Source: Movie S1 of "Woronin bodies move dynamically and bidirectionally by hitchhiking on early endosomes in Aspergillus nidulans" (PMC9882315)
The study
Woronin bodies are organelles derived from peroxisomes that plug the pores in the cross-walls (septa) of filamentous fungi after injury. The authors film them in living hyphae of A. nidulans and ask how they are distributed, whether and how they are transported, and whether this matters for their function.

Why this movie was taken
It is the wild type recording of the two organelles near a hyphal tip. Four stacked panels show the same field: transmitted light; Woronin bodies (SspA-mGFP5, a Woronin body protein) in grey; peroxisomes (mCherry-PTS1, a peroxisome import signal) in grey; and the merge, Woronin bodies green, peroxisomes magenta, overlap whitish. The rounded hyphal tip is on the right. The white arrow in the merge was added by the authors to point out signal they want followed. Spinning disk confocal, single focal plane, both colours taken simultaneously every 300 ms; the printed clock runs from 0.0 to 22.8 s. Scale bar 10 µm.

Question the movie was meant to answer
Do the Woronin body and peroxisome signals move in the hyphal tip, in which directions, and how do the two signals relate to each other over time?

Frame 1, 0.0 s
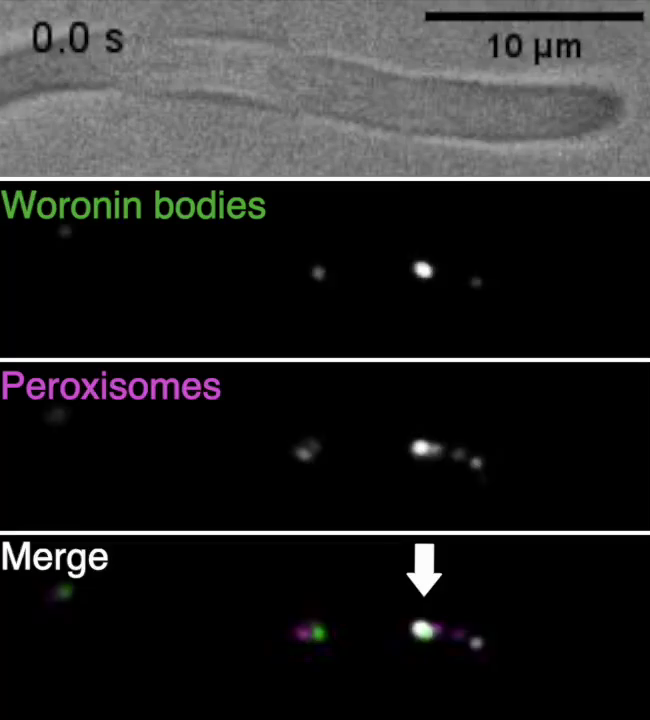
This hypha of *Aspergillus nidulans* grows at its rounded tip, and organelles can be carried along its length on microtubules, by kinesin toward the tip and by dynein away from it. In earlier work on this fungus, many moving peroxisomes did not recruit motors themselves but hitchhiked on early endosomes. Woronin bodies arise inside peroxisomes: SspA (the Hex1 homologue) is imported, assembles into a dense core, and the core can then bud off to plug septal pores after injury. The movie asks whether Woronin bodies also travel, and whether they do so alone or with peroxisomes.

At the start, the hypha looks intact and holds only a few labelled organelles in this focal plane, with none detectable in the last 6–7 µm behind the apex. The arrowed body, about 9 µm back, is rich in both SspA and PTS1 cargo, and its peroxisome signal extends tipward beyond the SspA. A small body nearer the tip also carries both, while a faint peroxisome between them lacks detectable SspA. Farther back, an SspA spot sits beside its brightest peroxisome signal. Because both channels were taken together, movement between exposures cannot explain that offset. It probably reflects a core at one side of a peroxisome, or a Woronin body attached to one. One frame cannot show motion.

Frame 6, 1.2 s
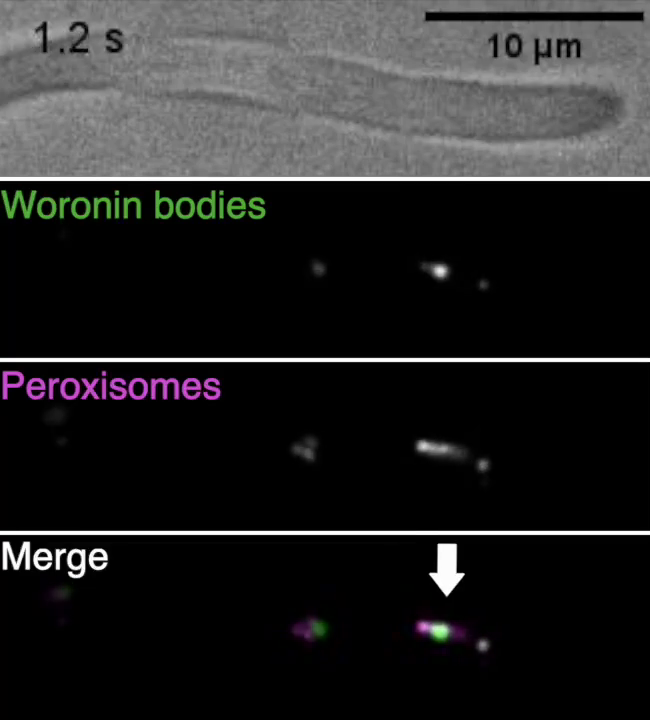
The large SspA-rich Woronin body is moving toward the tip, advancing about 0.8 µm in 1.2 s in small, same-direction steps. That consistency suggests pulling rather than random jitter, probably by kinesin directly or through a hitchhiking carrier, though neither motors nor endosomes are labelled. At roughly 0.7 µm/s it is slower than the 2–3 µm/s typical of early endosome runs in this fungus, as if under drag.

Its peroxisome does not simply travel with it. The bright rear end stays put and dims, while PTS1 signal fills the gap ahead, reaching the faint peroxisome there and forming a continuous strand about 2.3 µm long. The SspA core now lies midway along it, with a faint SspA remnant at the rear. Either one peroxisome is being drawn into a tubule, or a core-bearing peroxisome is sliding away from a stationary one; diffraction blurs the difference.

The small double-labelled body nearer the tip creeps forward about 0.3 µm with both markers together. The rear pair only rearranges locally, its SspA still beside its peroxisomes.

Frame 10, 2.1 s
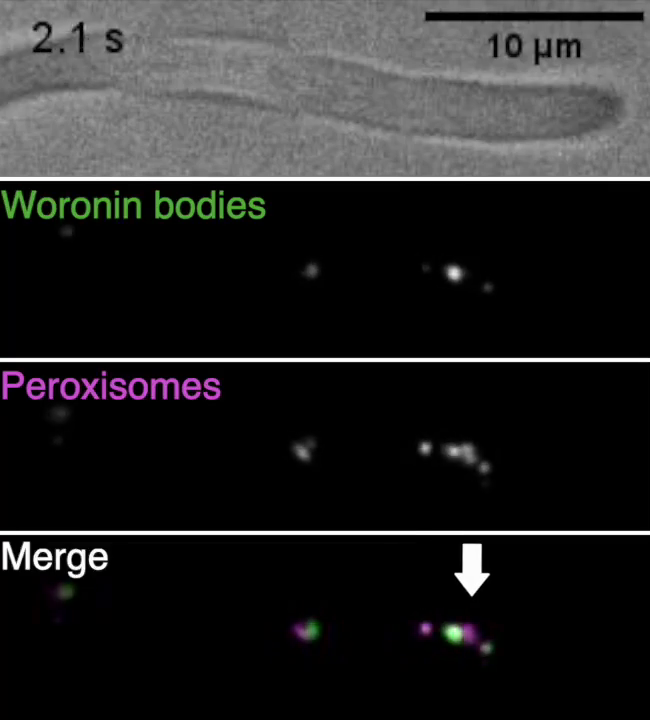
The strand has separated: the Woronin body pulls away tipward with part of the PTS1 signal, leaving a small peroxisome behind. The PTS1 strand is continuous until 1.5 s but has a clear gap by 1.8 s, while the SspA core advances another 0.65 µm at about the same 0.7 µm/s. The rear peroxisome shifts no more than 0.1 µm and retains a faint SspA spot, so both parts carry some Woronin body protein. Traction may have drawn out a tubule that then broke, perhaps by dynamin-assisted fission, or two touching peroxisomes may simply have parted. The unchanged speed gives no sign that this link was the main drag.

The core keeps its own PTS1 signal and closes on the SspA-poor peroxisome ahead, whose front advances less. That compacts the leading group into lobes and brings it near the double-labelled body, which creeps about 0.2 µm tipward.

Farther back, the SspA spot shifts about 0.3 µm away from the tip and its brightest PTS1 signal shifts about 0.2 µm the same way, so the pair stays offset. This is probably a local rearrangement.

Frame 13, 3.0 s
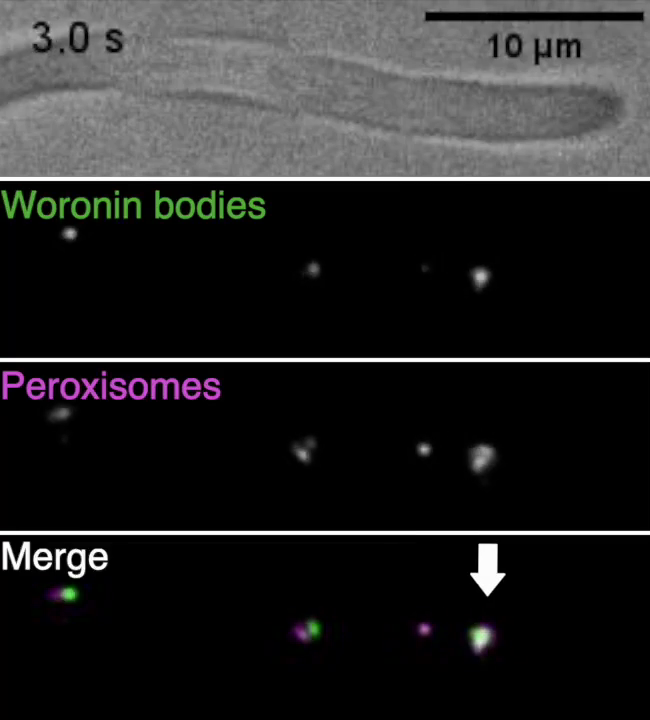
The Woronin body runs faster tipward now that it is free of the peroxisome behind, then gathers up the organelles ahead. Its SspA core advances about 1.2 µm in 0.9 s, roughly 1.3 µm/s against 0.7 before, while the abandoned peroxisome barely moves. I earlier saw no sign that this link was the main drag; the later speed-up makes drag more plausible, though a change in motor engagement would look similar.

The SspA-poor peroxisome ahead also moves tipward, but less. The small double-labelled body stops creeping and slips back about 0.3 µm, so the core catches it: their signals touch by 2.4 s and form one compact cluster by 3.0 s, with peroxisome cargo still reaching slightly tipward of the core. This shows close association, not fusion, and its leading edge is still about 6 µm from the apex.

Far behind, another SspA body brightens beside its peroxisome with little displacement, probably rising into focus. The middle pair barely changes.

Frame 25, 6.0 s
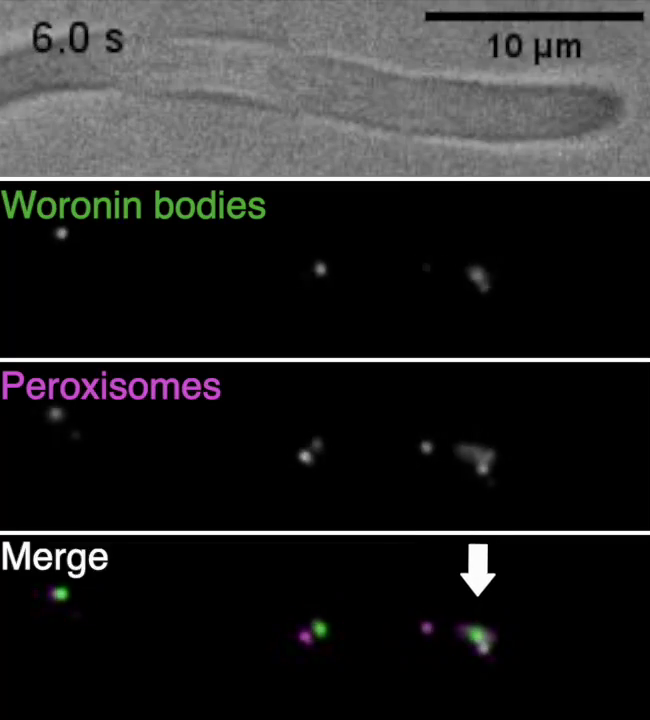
The Woronin body reverses direction, and its peroxisome turns back with it. The SspA core runs about another 0.8 µm tipward by 3.9 s, stalls until about 4.5 s, still 5–6 µm from the apex, then backs up nearly 1 µm by 6.0 s at roughly 0.6 µm/s. Directed travel both ways suggests opposing motors, probably kinesin giving way to dynein, on the membrane or a carrier endosome. The turn might mark a microtubule plus end, but no microtubules are labelled.

During the return, PTS1 signal stretches into a dimmer strand about 1.8 µm long that reaches rearward ahead of the core. Peroxisome signal now leads in both directions, which fits pulling on the peroxisome membrane with the core as cargo.

The small double-labelled body stays near its place: the core passes it, then passes back. The cluster at 3.0 s was therefore a crossing, not lasting capture. The abandoned peroxisome hardly moves, while the middle SspA spot shifts about 0.35 µm tipward with a fainter PTS1 lobe, away from the brighter peroxisome.

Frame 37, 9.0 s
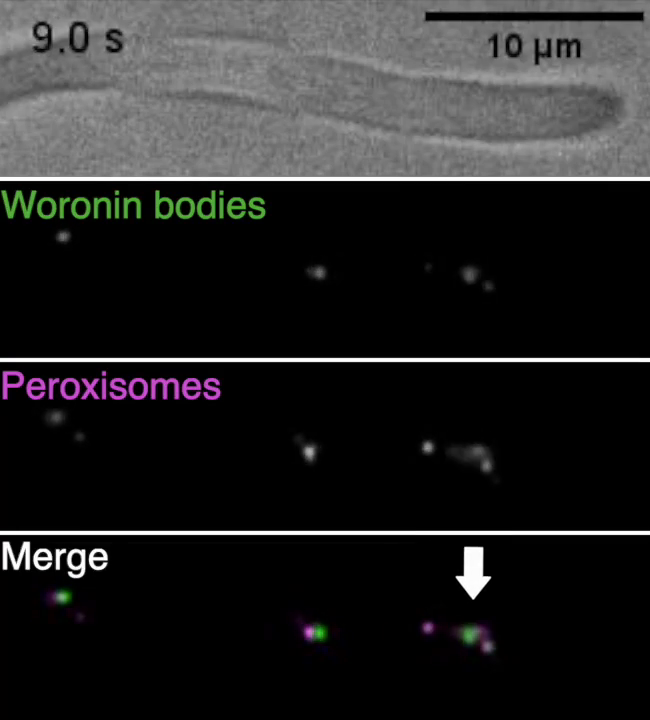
The Woronin body shuttles back and forth, still carrying peroxisome material. Its SspA core pauses until about 6.6 s, runs about 0.8 µm tipward by 7.8 s, then turns and backs up about 1.2 µm by 9.0 s at roughly 1 µm/s, ending only 0.3–0.4 µm behind its 6.0 s position. Such short, opposed runs fit kinesin and dynein alternating or competing on one cargo. It turns about 6 µm from the apex, slightly short of the earlier turn, so a fixed barrier seems less likely, though a dynamic microtubule end remains possible.

The PTS1 strand changes shape with these runs. Its rear end catches up during the tipward run, giving a compact, lobed mass, then leads the return as a dim tail, stretching the strand to about 2 µm. This again fits force acting on the peroxisome, with the core inside or attached.

The core passes the nearly stationary small double-labelled body both ways again, so nearby organelles are not simply swept by cytoplasmic flow. The abandoned peroxisome stays put. The middle SspA spot and its bright peroxisome close up again, so their earlier separation was a local fluctuation, not a departure.

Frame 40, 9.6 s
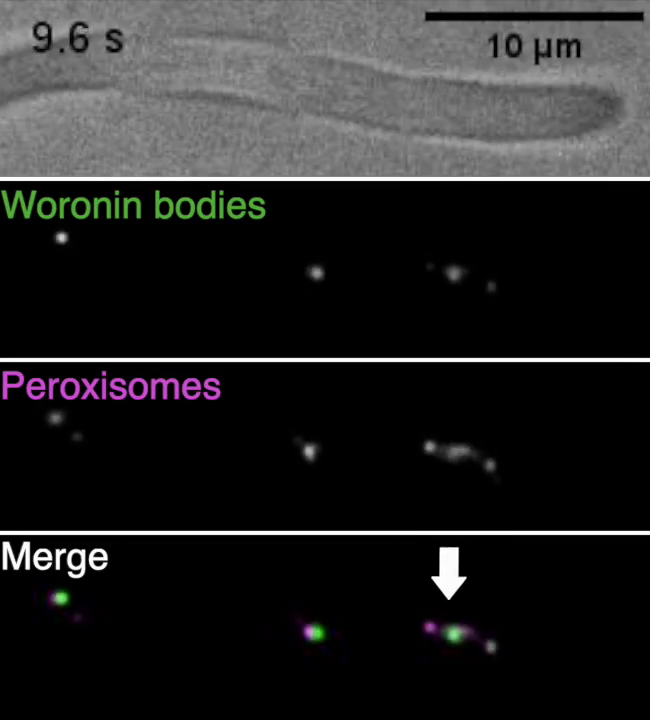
The Woronin body continues its run away from the tip and speeds up slightly: its SspA core backs up another 0.7 µm in 0.6 s, about 1.2 µm/s. Sustained travel in one direction fits a dynein-driven run, though the motor is unlabelled.

Its peroxisome signal still leads. By 9.3 s the PTS1 strand spans nearly the whole distance from the small double-labelled body to the abandoned peroxisome. By 9.6 s its bulk has drawn in around the core, leaving only a faint link to the small body, while a dim rear extension meets the abandoned peroxisome. Two peroxisomes that separated around 1.8 s are thus in apparent contact again. This could be docking or simply meeting on a shared track; nothing here shows fusion or exchange of contents.

The small body keeps both markers and edges about 0.15 µm tipward as the core retreats, again arguing against bulk flow. The middle pair hardly changes, and the farthest SspA body probably brightens by coming into focus.

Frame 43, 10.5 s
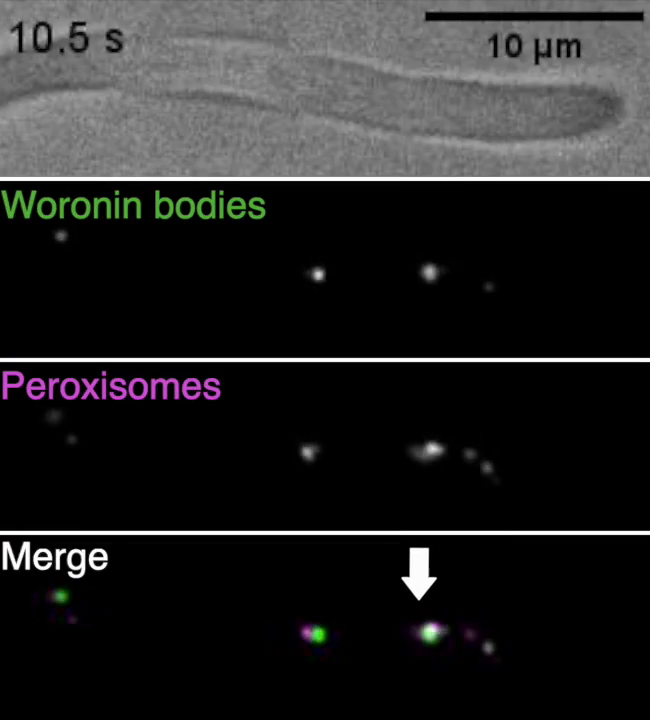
The Woronin body keeps moving away from the tip and reaches the peroxisome it left behind around 1.8 s. Its SspA core retreats another 1.1–1.2 µm in nearly equal steps, about 1.3 µm/s, so this run is longer and steadier than the earlier rearward ones and fits sustained dynein-driven transport, probably of the membrane or a carrier.

Dim PTS1 signal still leads. It has passed the stationary peroxisome and extends almost 1 µm rearward of the core, while the bright peroxisome and its faint SspA spot now overlap the core. As with the small double-labelled body, this may be only a crossing; onward co-travel would be needed to show capture.

The trailing link has broken: a faint PTS1 spot without detectable SspA drifts about 0.2 µm rearward, then stops while a clear gap opens. It could be a fragment pinched from the strand or the separate SspA-poor peroxisome dropped from the group. Either way, peroxisome material can part from the core in transit. The small double-labelled body and middle pair barely move, again excluding bulk flow.

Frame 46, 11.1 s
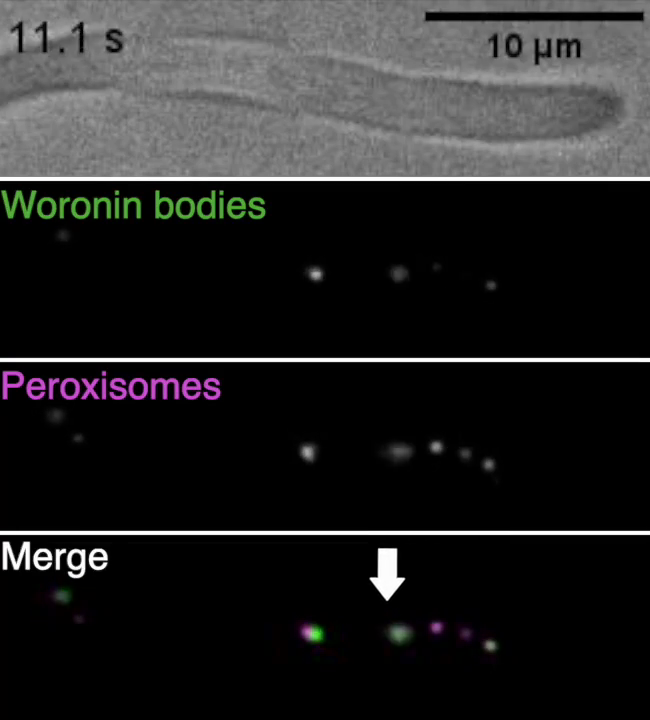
The Woronin body passes the stationary peroxisome without capturing it and accelerates away from the tip. Its SspA core covers about 1.4 µm in 0.6 s, roughly 2.4 µm/s against 1.3 before. That falls within the range reported for early endosomes in this fungus, so the earlier slowness was not a fixed limit. The speed-up fits dynein-driven transport under lower drag, and is compatible with hitchhiking, but no carrier is labelled.

A thin bridge still joins the two at 10.8 s in both channels, then a clear gap opens. The core has already sped up by then, so losing this link cannot explain the acceleration. The peroxisome stays in place with its faint SspA spot, making the encounter a crossing or brief tether.

Dim PTS1 signal moves with the core. At 11.1 s it reaches beyond the SspA about equally on both sides and the two centres coincide, so at this moment neither end of the peroxisome clearly leads. Both signals look fainter and broader, probably from motion during exposure or defocus rather than cargo loss. The neighbours shift 0.2 µm or less, so cytoplasmic flow is not carrying the core.

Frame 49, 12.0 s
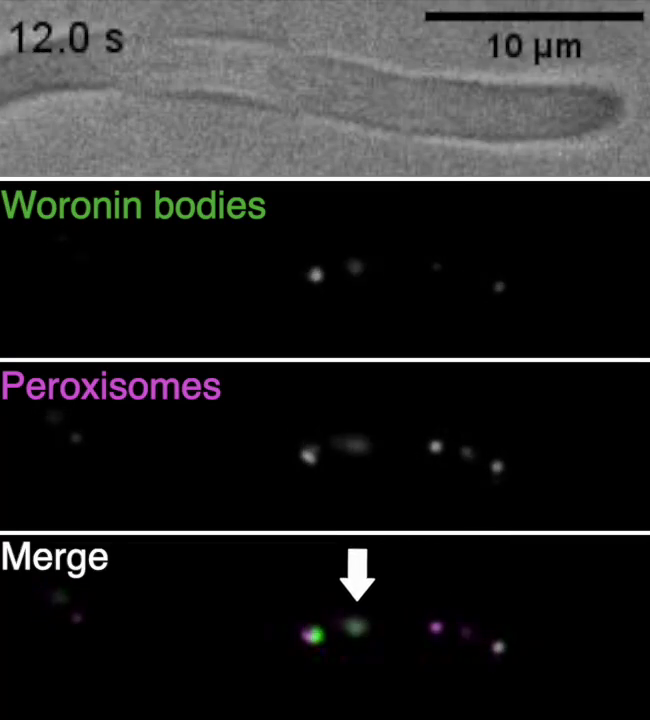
The Woronin body keeps running fast away from the tip. Its SspA core travels about 2.0 µm in 0.9 s in steps of 0.5–0.8 µm, roughly 2.2 µm/s, ending about 12 µm behind the apex. Three more steps without a pause show that the earlier speed-up was not a momentary jerk. They fit processive dynein-driven transport, probably on a microtubule, perhaps by hitchhiking on an early endosome. The path bends with the hypha, as expected for a track along its axis.

The rearward end of the peroxisome leads again: from 11.7 s the dim PTS1 strand lengthens to reach about 1 µm rearward of the core. Motion blur should smear both markers equally, so it cannot explain this one-sided extension. The strand is nearing the middle pair, but a gap remains.

The small double-labelled body jumps about 0.3 µm tipward, mostly in the last step, with both markers together, while the peroxisomes between stay put. Opposite and independent movements again argue against bulk flow. The farthest SspA body fades, probably by leaving focus.

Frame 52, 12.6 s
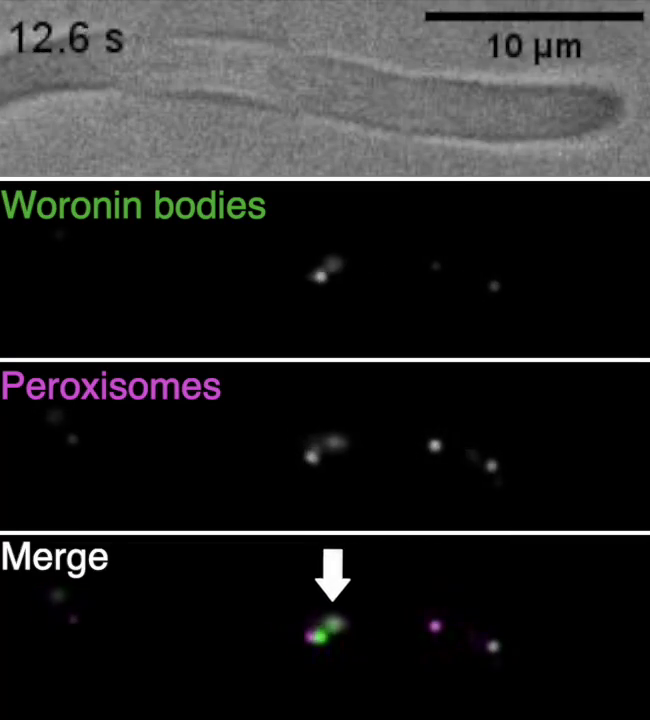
The Woronin body keeps moving away from the tip but slows as it reaches the middle pair. Its SspA core covers about 1.0 µm in 0.6 s, roughly 1.7 µm/s against 2.2 before, ending about 13 µm behind the apex. This still fits dynein-driven transport, and the slowing could reflect crowding, drag from contact or a change in motor engagement.

The peroxisome makes the first apparent contact: the leading PTS1 strand reaches the pair's peroxisome by 12.3 s, then shortens as the core catches up. By 12.6 s the SspA signals touch too, although the two cores remain distinct, about 0.8 µm apart and partly side by side. The pair shifts only about 0.2 µm, toward the newcomer, so it is not being pushed along. Earlier encounters ended as crossings, so this need not be capture.

Nearer the tip, the small double-labelled body slips back about 0.2 µm with both markers. The SspA-poor peroxisome beside it drifts tipward and dims, perhaps through defocus or stretching.

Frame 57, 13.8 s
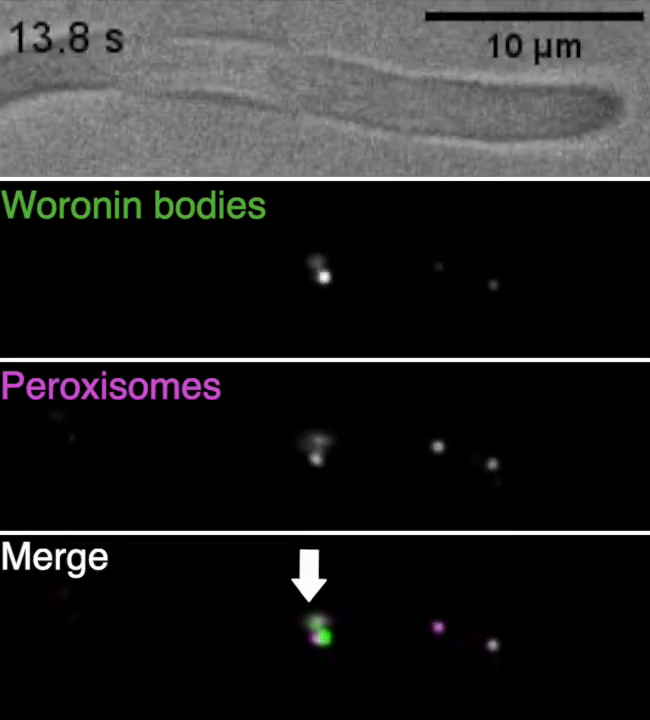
The Woronin body's fast run away from the tip ends beside the middle pair. Its SspA core covers about 0.5 µm by 12.9 s and another 0.4 µm by 13.2 s, slides past the pair's core, then stalls about 14 µm behind the apex, with only a slight tipward drift by 13.8 s. Dynein may have disengaged, met opposing kinesin, or been held by contact with the neighbour; since the core had already slowed, a tether is possible but not shown.

The two cores stay distinct, 0.6–0.9 µm apart and mainly across the hypha, so they have not merged. Meanwhile the pair's SspA and PTS1 signals creep about 0.2 µm tipward, opposite to the newcomer's run, so it was not towed.

While the core stalls, its PTS1 signal keeps changing shape, again reaching rearward as a dim lobe with a brighter part tipward, as if the peroxisome were still under tension. The two peroxisome signals touch, but diffraction hides whether they are joined. The core's SspA roughly doubles as it stops, then dims at 13.8 s, changes too quick for import and probably due to focus and blur. Nearer the tip, the SspA-poor peroxisome fades from view, probably out of focus.

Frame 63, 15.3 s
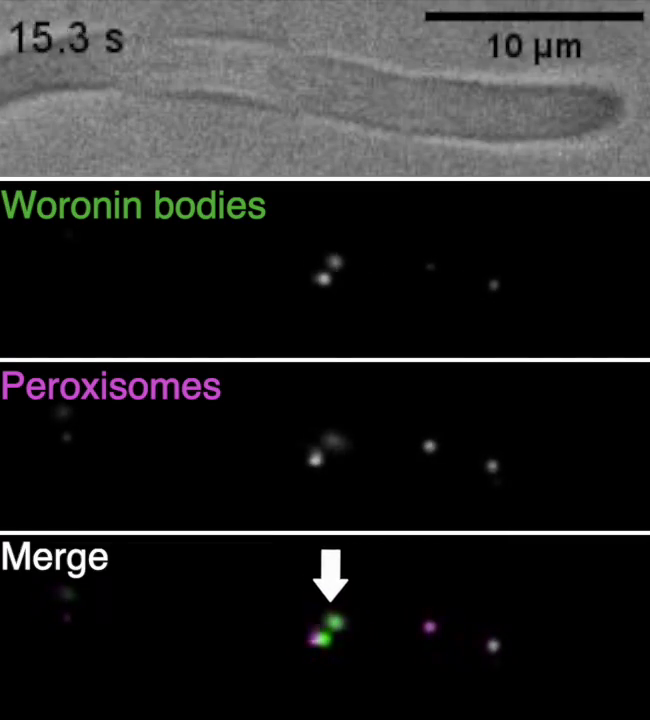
The Woronin body reverses again and starts back toward the tip, so contact with the middle pair was not lasting capture. Its SspA core barely moves until 14.4 s, then advances about 0.8 µm by 15.3 s in uneven steps with a pause near 15.0 s. This slow restart, under 1 µm/s, fits kinesin gradually prevailing over dynein, though release from a brief tether is equally possible.

Its peroxisome turns with it. The tipward edge of the PTS1 signal creeps about 0.2 µm forward by 14.4 s while the core holds; then, in the same step at 14.7 s, core and PTS1 signal move tipward together and the rearward lobe draws in. By 15.3 s it has nearly separated from the pair's peroxisome, which stays put with its own SspA core, so neither tows the other. The moving core brightens again, supporting the view that its earlier dimming was defocus.

The peroxisome once left behind drifts about 0.4 µm away from the tip with its faint SspA, opposite to the core, while the small double-labelled body holds still, again arguing against bulk flow.

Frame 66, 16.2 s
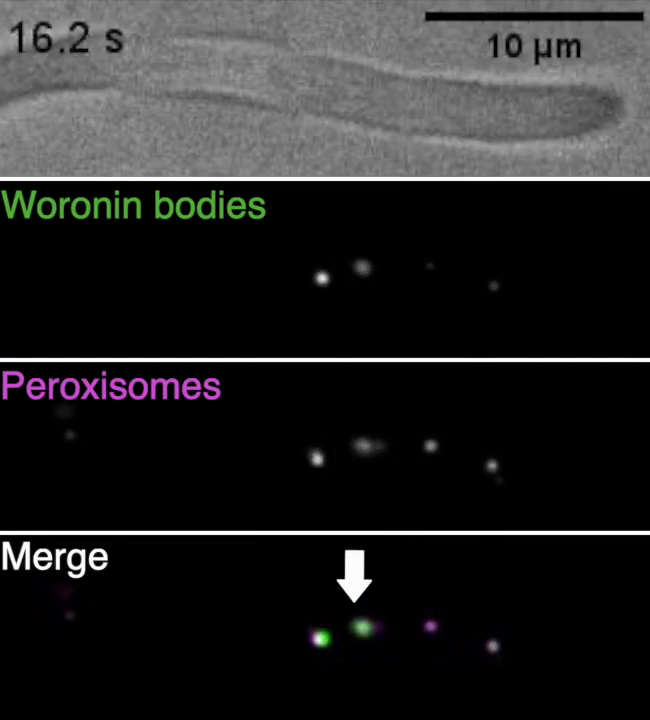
The Woronin body resumes directed travel toward the tip, now clear of the middle pair. Its SspA core advances about 1.3 µm in 0.9 s, averaging 1.4 µm/s, and ends about 12 µm behind the apex. Progress is jerky, with a near-pause around 15.9 s between two quicker steps, which fits kinesin-driven transport with brief opposition or detachment, though no motor is labelled.

Its peroxisome travels with it and changes shape. PTS1 signal gathers around the core by 15.6 s, then splits into two lobes and pushes a dim one tipward, about 0.8 µm ahead of the core. The peroxisome end again leads, supporting force on the peroxisome or a carrier rather than on the core directly.

No PTS1 or SspA strand bridges the widening gap to the pair, whose core stays put with its peroxisome, so the encounter ended without visible transfer. The two peroxisomes nearer the tip barely move, so the core is moving independently of its neighbours.

